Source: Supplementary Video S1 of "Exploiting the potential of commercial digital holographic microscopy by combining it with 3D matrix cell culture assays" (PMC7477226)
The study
The authors grow human U2OS cells in three extracellular settings (uncoated plastic wells, 1% Matrigel, or embedded in 50% Matrigel) and film them with a commercial label-free digital holographic microscope, to test whether the instrument and its software can be used with thick gels.

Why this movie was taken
According to the file order and caption it is the uncoated condition, one of three parallel movies; nothing printed in the frames confirms the condition. Cells were seeded about 1 h before washing and further preparation. There is no stain: pseudocolour shows optical thickness calculated from the phase shift of laser light, from black (0 µm) through cyan and yellow to white (11 µm), as on the colour bar at left. Single panel, 2D view, 20x objective, one image every 15 min for a stated 16 h (62 frames in the file). No clock or scale bar; the field is roughly 500 x 500 µm.

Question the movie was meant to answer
What shape and thickness do the cells have in this environment, and how do they move, divide and contact one another over time?

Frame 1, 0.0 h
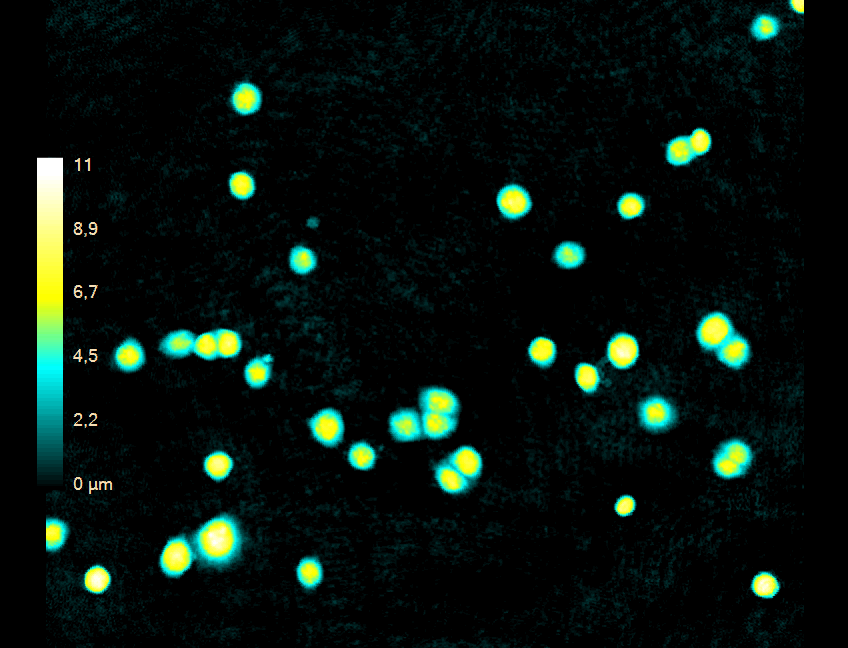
These are human U2OS osteosarcoma cells, adherent and mesenchymal-like, recently seeded on what is probably bare plastic. In culture generally, such cells settle as spheres held round by cortical actomyosin tension. Integrins then bind proteins adsorbed from serum or secreted by the cells, and adhesions form. Rac- and Arp2/3-driven actin polymerisation pushes out lamellipodia, so the cell flattens before polarising and crawling. At mitosis it rounds up again. Optical thickness can follow all this without a stain, because spreading thins the cell and rounding thickens it. The experiment asks how this substrate shapes those behaviours.

At present the population is still in early attachment. Nearly all of the three dozen or so cells are compact and round, roughly 15-25 µm across, thickest at the centre (about 6-9 µm), with no elongated bodies or broad lamellae. A few are lower and have softer margins, and the largest, very thick cell has a thin skirt, possibly the start of spreading, though defocus could look similar. One cell bears a small bleb-like bump. Several cells touch in pairs or triplets, which may be seeding clumps or recent daughters. Roundness cannot identify mitosis yet, since unspread cells look the same.

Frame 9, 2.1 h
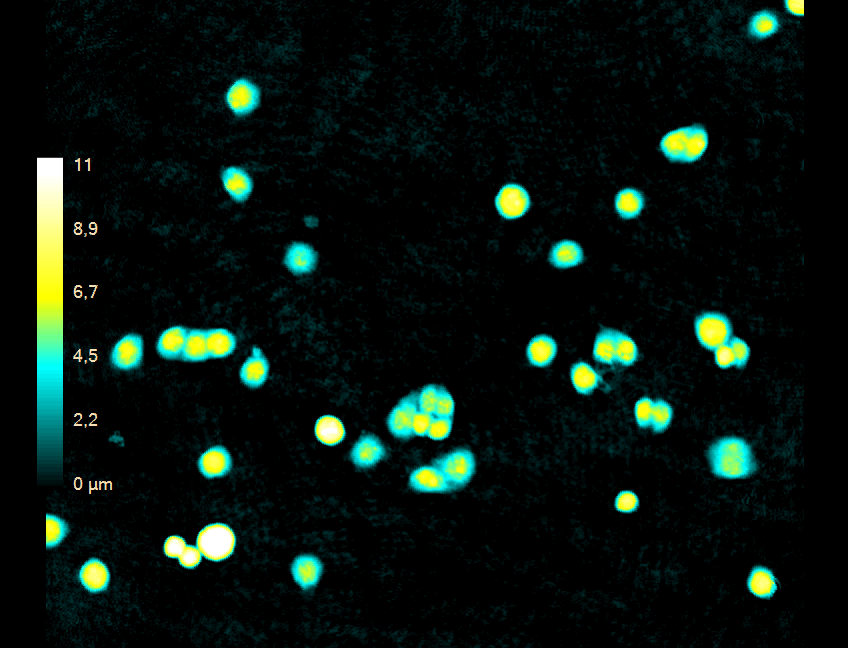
Mitosis is the most conspicuous activity now, while interphase cells flatten only modestly. Six cells divide, including two touching neighbours in the central cluster that round about 15 min apart and become four daughters. Before dividing, they typically draw in soft margins and become sharp-edged and thicker, then separate within roughly 15-45 min. In other cells, Cdk1 controls adhesion loss [PMC6122981] while Ect2-RhoA stiffens the actomyosin cortex [PMC3763371] and internal pressure rises; an actomyosin ring then cleaves the cell. The earliest daughters are already lower and broader, so adhesion is resuming.

The giant cell loses its skirt and exceeds 11 µm, supporting the earlier idea that the skirt was real spreading. It has stayed round and undivided for at least 45 min, perhaps because a polyploid chromosome set prolongs the spindle checkpoint. Another cell, which had stretched to touch its neighbour, has just rounded up. Six divisions among about three dozen cells in two hours is brisk, but too few to tell partial synchrony from chance.

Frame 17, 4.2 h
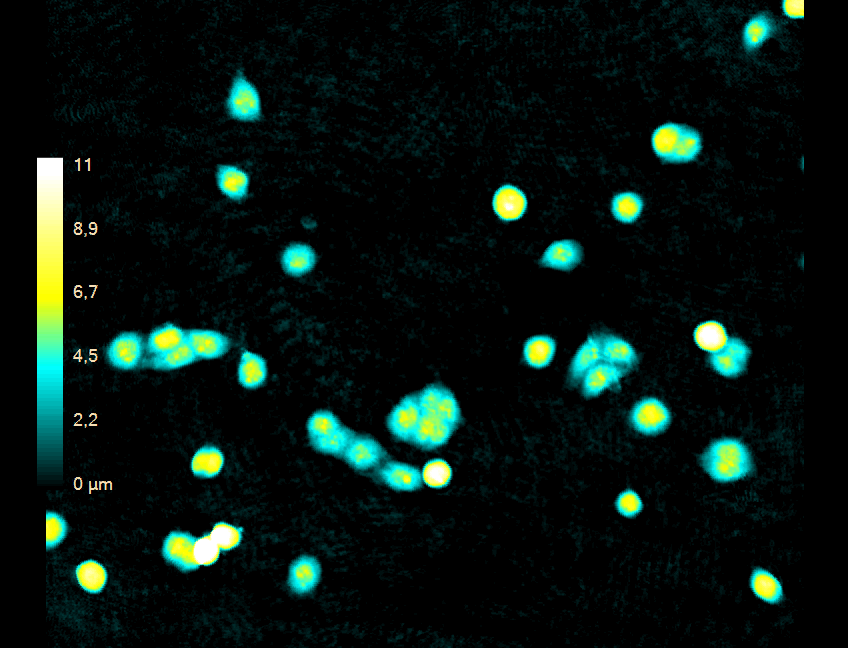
The population is moving from rounding toward adhesion, although mitosis continues. Two more cells divide, one by 2.6 h and the other by 3.1 h. The first pair's daughters are briefly elongated and ragged as they part, then stay thick and pressed together for about an hour before flattening by 3.9 h and joining two neighbours in a chain. This delay fits Cdk1 inactivation letting integrin adhesions and Rac-driven spreading recover as cortical tension falls. Two other cells have become very thick and sharp-edged and are probably entering mitosis.

The giant cell finally leaves its round state by 3.7 h, after at least two hours. It is drawn out into two ragged, elongated bodies with small lobes beside them, then rounds into two very thick products by 3.9 h, which favours prolonged mitosis over simple detachment. One product keeps a bumpy margin, perhaps from cortical blebbing, so viability is uncertain.

Both the 3.1 h daughters and an earlier pair now share a single rounded outline; close re-apposition or furrow regression could explain it. Clusters broaden and thin, while two isolated cells gain pointed ends, an early sign of polarisation.

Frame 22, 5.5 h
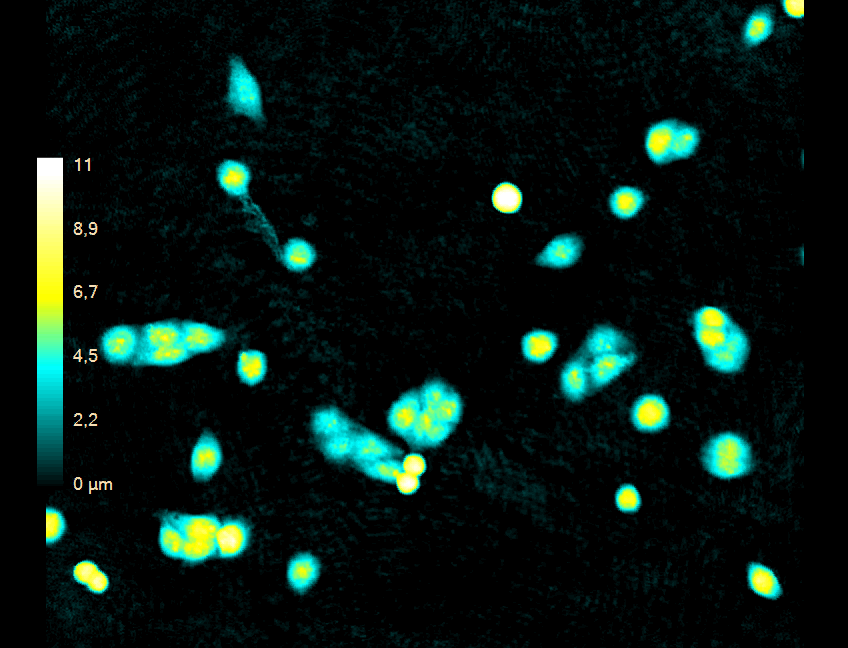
Mitosis continues alongside re-spreading. The two cells suspected of entering mitosis both divide, one by 4.7 h and the other, at the end of the chain, by 5.2 h after about an hour round. A third, isolated cell splits by 5.0 h; its daughters part, then press together again, showing that re-apposition can follow division. The first pair drops from over 11 µm and flattens against its neighbour within about 45 min, consistent with adhesion recovering after mitotic exit. Another isolated cell thickens to about 11 µm but has not divided.

The giant cell's products also lower and join the adjacent cluster, so they probably survived, at least so far; their chromosome content remains unknown.

Two isolated bodies become spindle-shaped, probably as actin protrusion concentrates at opposite ends. One is an interphase cell. The other is the daughter pair born by 3.1 h: its single outline now elongates as a unit, keeps the whole pair's optical volume and shows no clear boundary, so cytokinesis may have reversed to leave a binucleate cell, though tight apposition is possible.

Between two other cells, a very thin strand roughly 45 µm long appears by 5.0 h and spans the gap by 5.2 h. It could be a rapid membrane protrusion, but a previously undetected process or extracellular material is also possible.

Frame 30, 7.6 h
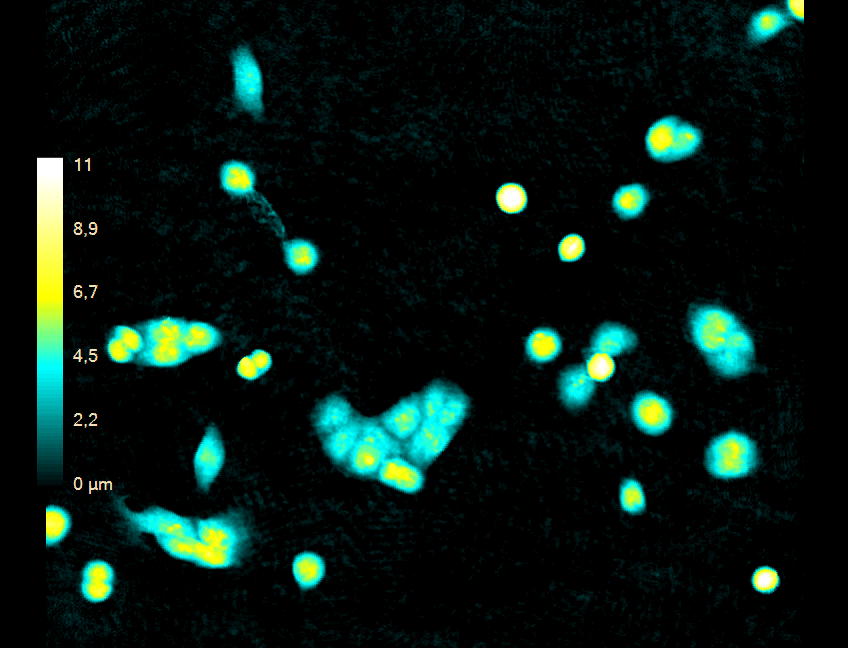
Cells keep alternating between mitotic rounding and spreading. The cell at the outer end of the left-hand chain rounds up by 6.0 h and splits by 6.8 h. A brighter band across it at 6.3-6.6 h could be an aligned metaphase plate, though without a DNA stain this is a guess. Its isolated neighbour is round and thick by 6.6 h and divided by 7.1 h. Three more cells, including two that were tapered, have rounded and thickened and are probably in mitosis. Losing their points shows that polarisation is reversible. The isolated 11 µm cell has now stayed thick and round for over two hours undivided, so mitotic delay or failed adhesion are both possible.

Meanwhile, postmitotic daughters flatten, and two central clusters merge into one V-shaped group by about 6.6 h, probably through spreading margins. The lower-left cluster sends out a broad, thin protrusion, probably an actin-driven lamella. The strand between two cells persists without drawing them together, making a brief exploratory protrusion less likely than a stable tether or deposited material.

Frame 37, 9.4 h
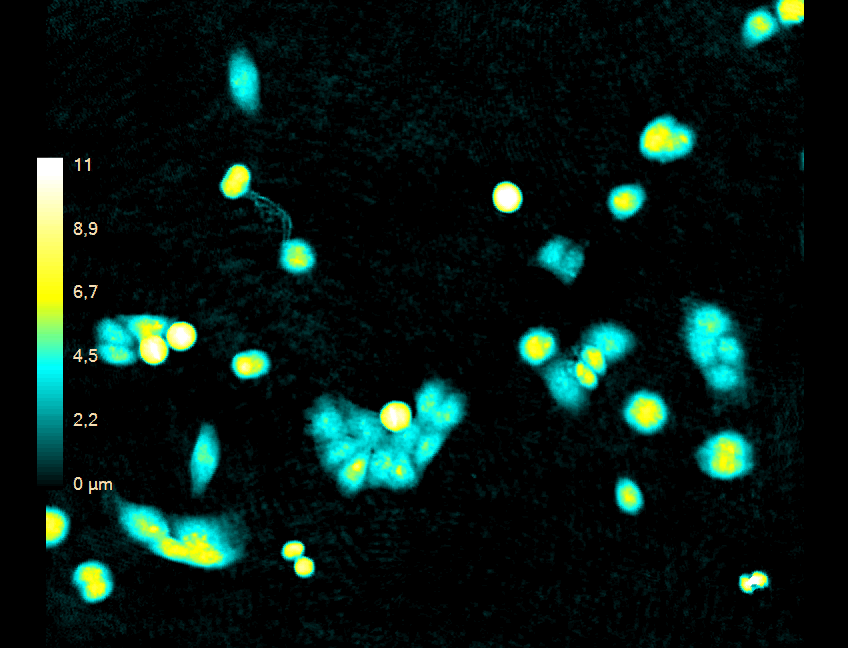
Mitosis is still cycling cells between rounding and spreading. Of the three suspected mitotic cells, one splits by 8.1 h and its daughters flatten by 8.9 h, so adhesion can recover within about 45 min. The second splits by 8.4 h, and its daughters begin to flatten between two spread neighbours. The third pinches into two joined lobes by 8.7 h, turns hollow-looking at 8.9-9.2 h, then is one small bilobed body. The hollow is probably a phase error in so thick a cell, since most of its optical volume is back by 9.4 h; failed cytokinesis or blebbing death are both possible.

Two further cells round by 7.9 h and divide by 8.7 and 9.4 h. The first keeps its strand throughout, so the link withstands mitotic rounding, and its daughters close up into one oval by 9.4 h. In the left-hand chain, two adjacent cells thicken together by 9.2 h, and a cell in the V-shaped group rounds within about 15 min. Neighbours staying spread suggests that adhesion loss is cell-autonomous.

The isolated 11 µm cell remains undivided after roughly four hours, making ordinary mitosis less likely. The lower-left cluster's thin protrusion shortens as the cell body thickens behind it, probably through actomyosin retraction.

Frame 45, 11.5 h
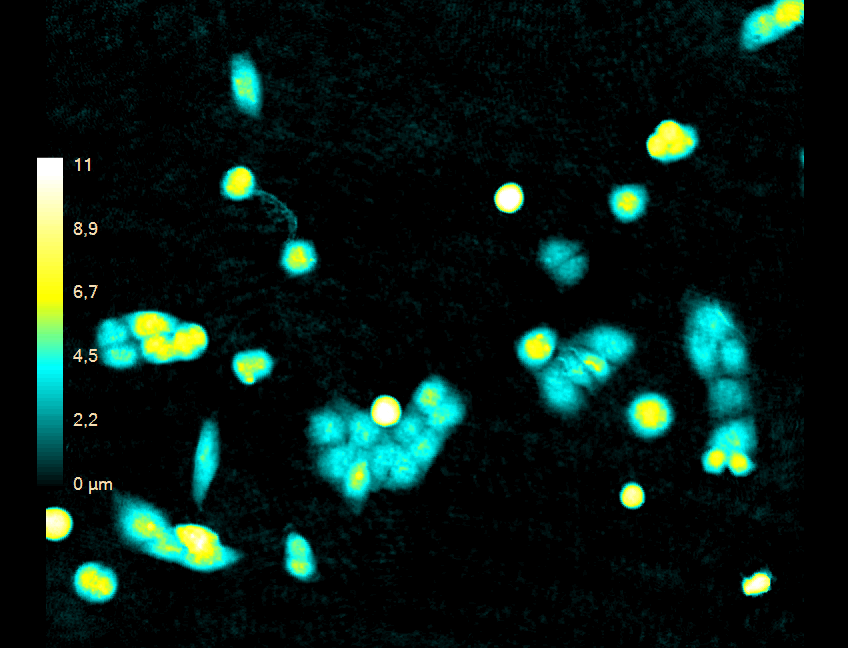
The cells remain split between mitotic rounding and re-adhesion, with divisions now occurring mostly inside contacting groups. The two thick neighbours in the left-hand chain both divide by 10.2 h, and their products sink from about 10 to 7-8 µm by 11.3 h, so they have begun to re-adhere. Such matched timing would fit sisters sharing a cell-cycle phase. In the upper-right pair, one member rounds by 10.2 h and divides by 11.0 h beside its spread partner. At far right, what looked like one large cell proves to be at least two: one rounds by 10.8 h and splits by 11.3 h, while the other links to the cluster above.

The lower-centre daughters press together, then spread as a unit. The lower-left cluster loses its lamella between 10.8 and 11.3 h and one of its cells thickens without becoming a smooth sphere, so mitotic entry is only one possibility. A small oval cell and a left-edge cell round by 11.5 h.

The V-group's round cell is undivided after two hours, and the isolated one after about six, suggesting a delayed mitosis, arrest or failed adhesion. The bilobed cell that began to split at 8.7 h is now one irregular, unspread mass with nearly its original optical volume, so failed cytokinesis is at least as likely as death.

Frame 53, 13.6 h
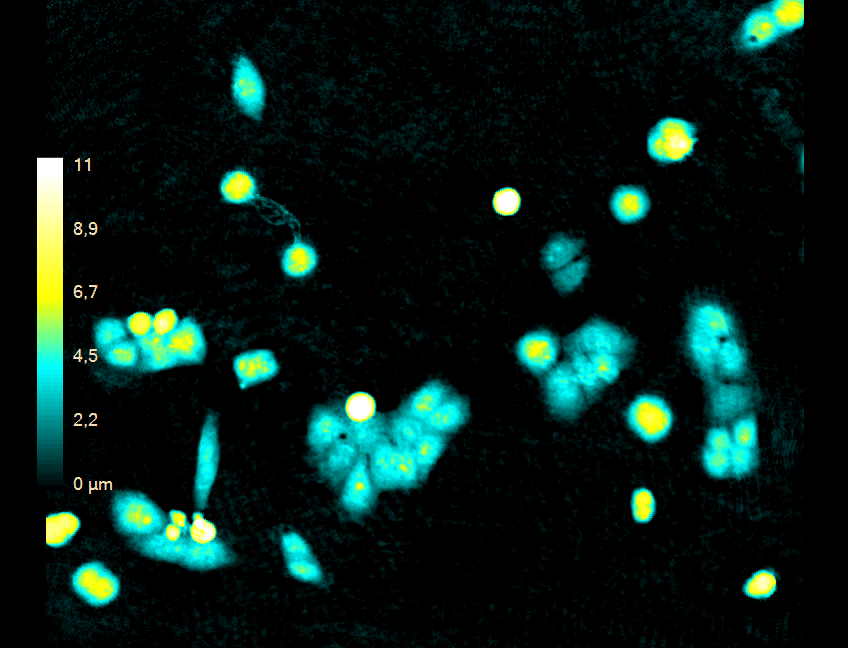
One cell in the lower-left cluster is probably dying while its neighbours live on. It blebs violently by 11.8 h and, through 13.6 h, throws out thick lobes, some of which look almost separate. This suggests apoptosis, in which caspase-cleaved ROCK1 drives forceful contraction and membrane blebbing [PMC8087448], though no death marker is present. The adjoining cells stay spread, so the death remains local. In the upper-right group, one cell thickens at 13.4 h and turns rough-edged by 13.6 h, perhaps the start of a second such event.

Elsewhere proliferation continues. The small round cell divides by 12.3 h, but its daughters press back together into one oval by 13.1 h. In the far-right group, the earlier daughters flatten, then the cell above them rounds by 12.6 h, splits by 13.1 h and yields a low four-cell patch. A left-edge cell divides by 12.9 h; a left-chain cell rounds up then and separates by 13.6 h.

The V-group's round cell slides roughly 15-20 µm along the group's margin, so it is probably weakly attached. It remains undivided after four hours, and the isolated one after about eight, so prolonged mitosis, arrest and failed adhesion all remain open.

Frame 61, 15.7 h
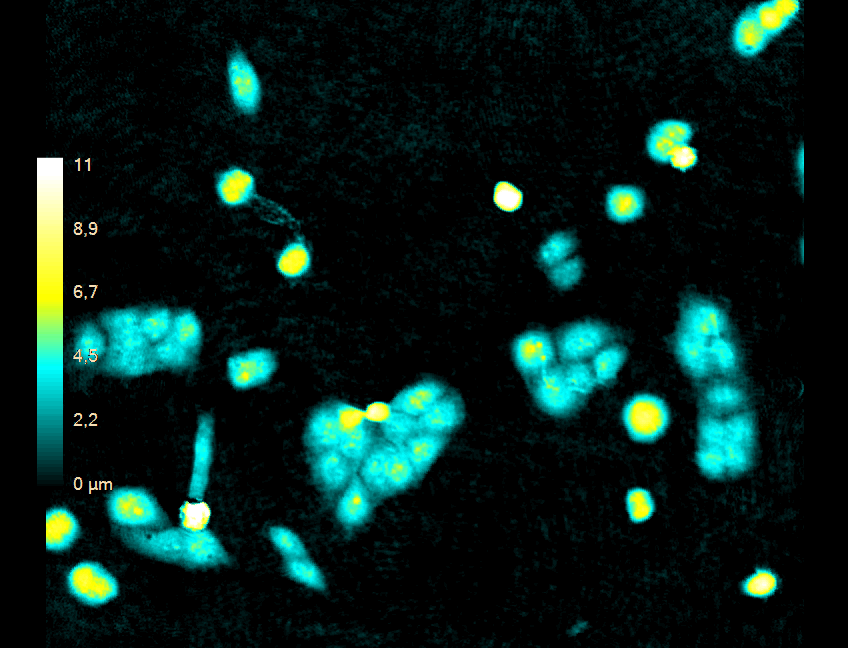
The V-group's delayed round cell finally leaves its rounded state. After more than five hours round, it stretches by 14.7 h into a bead-like string along the margin, then becomes two bodies joined by a bridge. One lowers into the group by 15.7 h, so delayed, perhaps abnormal mitosis is likelier than immediate death. The persistent bridge could be unfinished abscission or trapped chromatin.

The suspected apoptotic cell pulls its lobes into one rough, unspread ball by about 14.7 h, so they were probably attached blebs. A second cell, in the upper-right group, is likewise rough, very thick and displaced to the group's outer edge by 15.0 h without dividing, while its companions flatten; death is likely but unproven in both. By contrast, the cell that failed to split at 8.7 h has become a broader oval about 10 µm thick, which argues against its death. The isolated thick cell puts out lobes at 15.2-15.5 h without dividing, implying an active cortex.

Normal division continues: the lower strand-linked cell rounds by 14.2 h and splits by 14.7 h, its daughters re-apposing by 15.5 h beside the strand. A top-right corner cell splits by 15.0 h. Left-chain daughters flatten by 14.4 h, while a neighbour crawls away behind a thin lamella, so the chain's contacts are not permanent.

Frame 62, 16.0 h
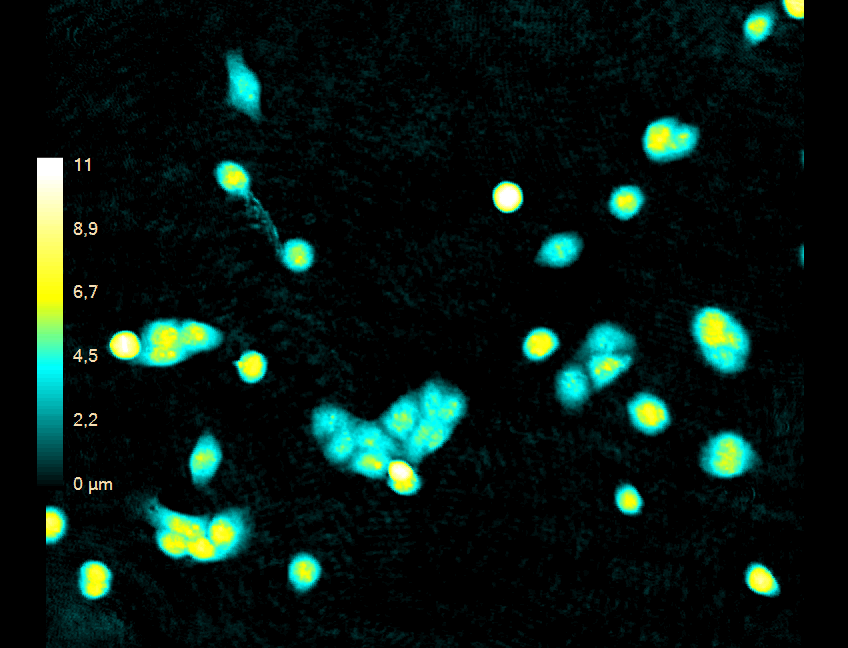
The cells have probably not changed as this frame implies. It seems to be out of sequence, showing a state that belongs between 6.3 and 6.6 h, so I read no new late events from it. In 15 min, several separated daughter pairs would have to become single cells, the left-hand chain would have to lose members, and the two suspected dying cells and the V-group bridge would have to vanish without debris. Instead, the chain's outer cell is again round with a bright central band, as just before its division near 6.8 h; its isolated neighbour is undivided; and a tapered cell that was fully round by 6.6 h is still tapered.

If so, 15.7 h is the last reliable time point, and the fates of the dying and bridged cells stay open. Set against that earlier state, the later population has more cells in broader, lower clusters, consistent with division followed by re-adhesion. The strand and the very thick isolated cell appear in both, supporting a stable link and a long-lasting failure to spread.

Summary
U2OS cells alternate between two mechanical states. Adhesion and actin protrusion flatten them; in other cells, Cdk1 and RhoA drive mitotic rounding. Optical thickness reports both without a stain. At 0.0 h nearly all of about three dozen cells were compact and about 6-9 µm thick. By 2.1 h six had divided, and about thirty divisions followed one another at a fairly steady rate until at least 15 h. Most cells separated within an hour or two of rounding, and many daughters flattened within about 45 min, while others pressed back together, some into a single outline with no visible boundary. One such unit, born by 3.1 h, became a spindle by about 5.5 h, as did an isolated interphase cell. By about 6.6 h two central clusters had merged into a V-shaped group. Groups then enlarged by division and re-adhesion, giving broad, thin clusters at 9.4 and 13.6 h. A few cells departed from this cycle: a giant cell divided late, by 3.7-3.9 h; one cell pinched at 8.7 h but fused into one mass; two cells blebbed, from 11.8 and about 13.6 h, and probably died; another divided abnormally around 14.7-15.7 h. The final frame probably belongs between 6.3 and 6.6 h, so reliable evidence ends at 15.7 h.

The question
The movie answers this partly. Shape and division are clear: cells begin round (0.0 h), then diversify into spindles, flat clusters and persistent rounds (9.4, 13.6 h). Median optical thickness falls from about 5.4 to 4.1 µm while covered area roughly doubles. Spread cells measure roughly 3-6 µm and mitotic cells 9-11 µm or more, but the scale saturates at 11 µm, and conversion to thickness depends on an assumed refractive index. Contacts form and persist as groups enlarge (4.2 to 13.6 h), though one cell crawls out of its chain from about 14 h. Most cells move little. The movie alone cannot show what the substrate causes. In the parallel 1% Matrigel movie, cells are already thinner (median about 3.5 µm), often angular and protrusive at the first frame; in 50% Matrigel they also start near 3.5 µm but reach about 4.1 µm. So the slow spreading here is not seen in every setting, but one field per condition, and a gel's own refractive index, limit any causal claim.

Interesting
First, prolonged rounding had different outcomes. The giant cell divided after at least two hours, a V-group cell formed bridged bodies after more than five, and an isolated cell stayed round for about eleven, its footprint shrinking by nearly a fifth between 8.4 and 13.6 h. Spindle-checkpoint delay is plausible for the first two; the third may simply not adhere, or be in slow decline. Confidence is high in the durations, low in the causes. Imaging H2B-GFP and tubulin, with checkpoint inhibition, would separate these.

Second, a looped strand joined two cells from about 5 h and survived the division of both. It could be retraction fibres, a membrane tether or deposited matrix. Its persistence is certain, its nature unknown. Membrane dye, F-actin and fibronectin labelling would identify it.

Third, grouped cells were usually flatter than isolated ones (13.6 h). Contact or shared secreted matrix may aid spreading, or spread cells may simply meet more often. Confidence is moderate, since isolated spindles also flattened. Micropatterned single cells and pairs, with and without fibronectin or N-cadherin blocking, would test this.

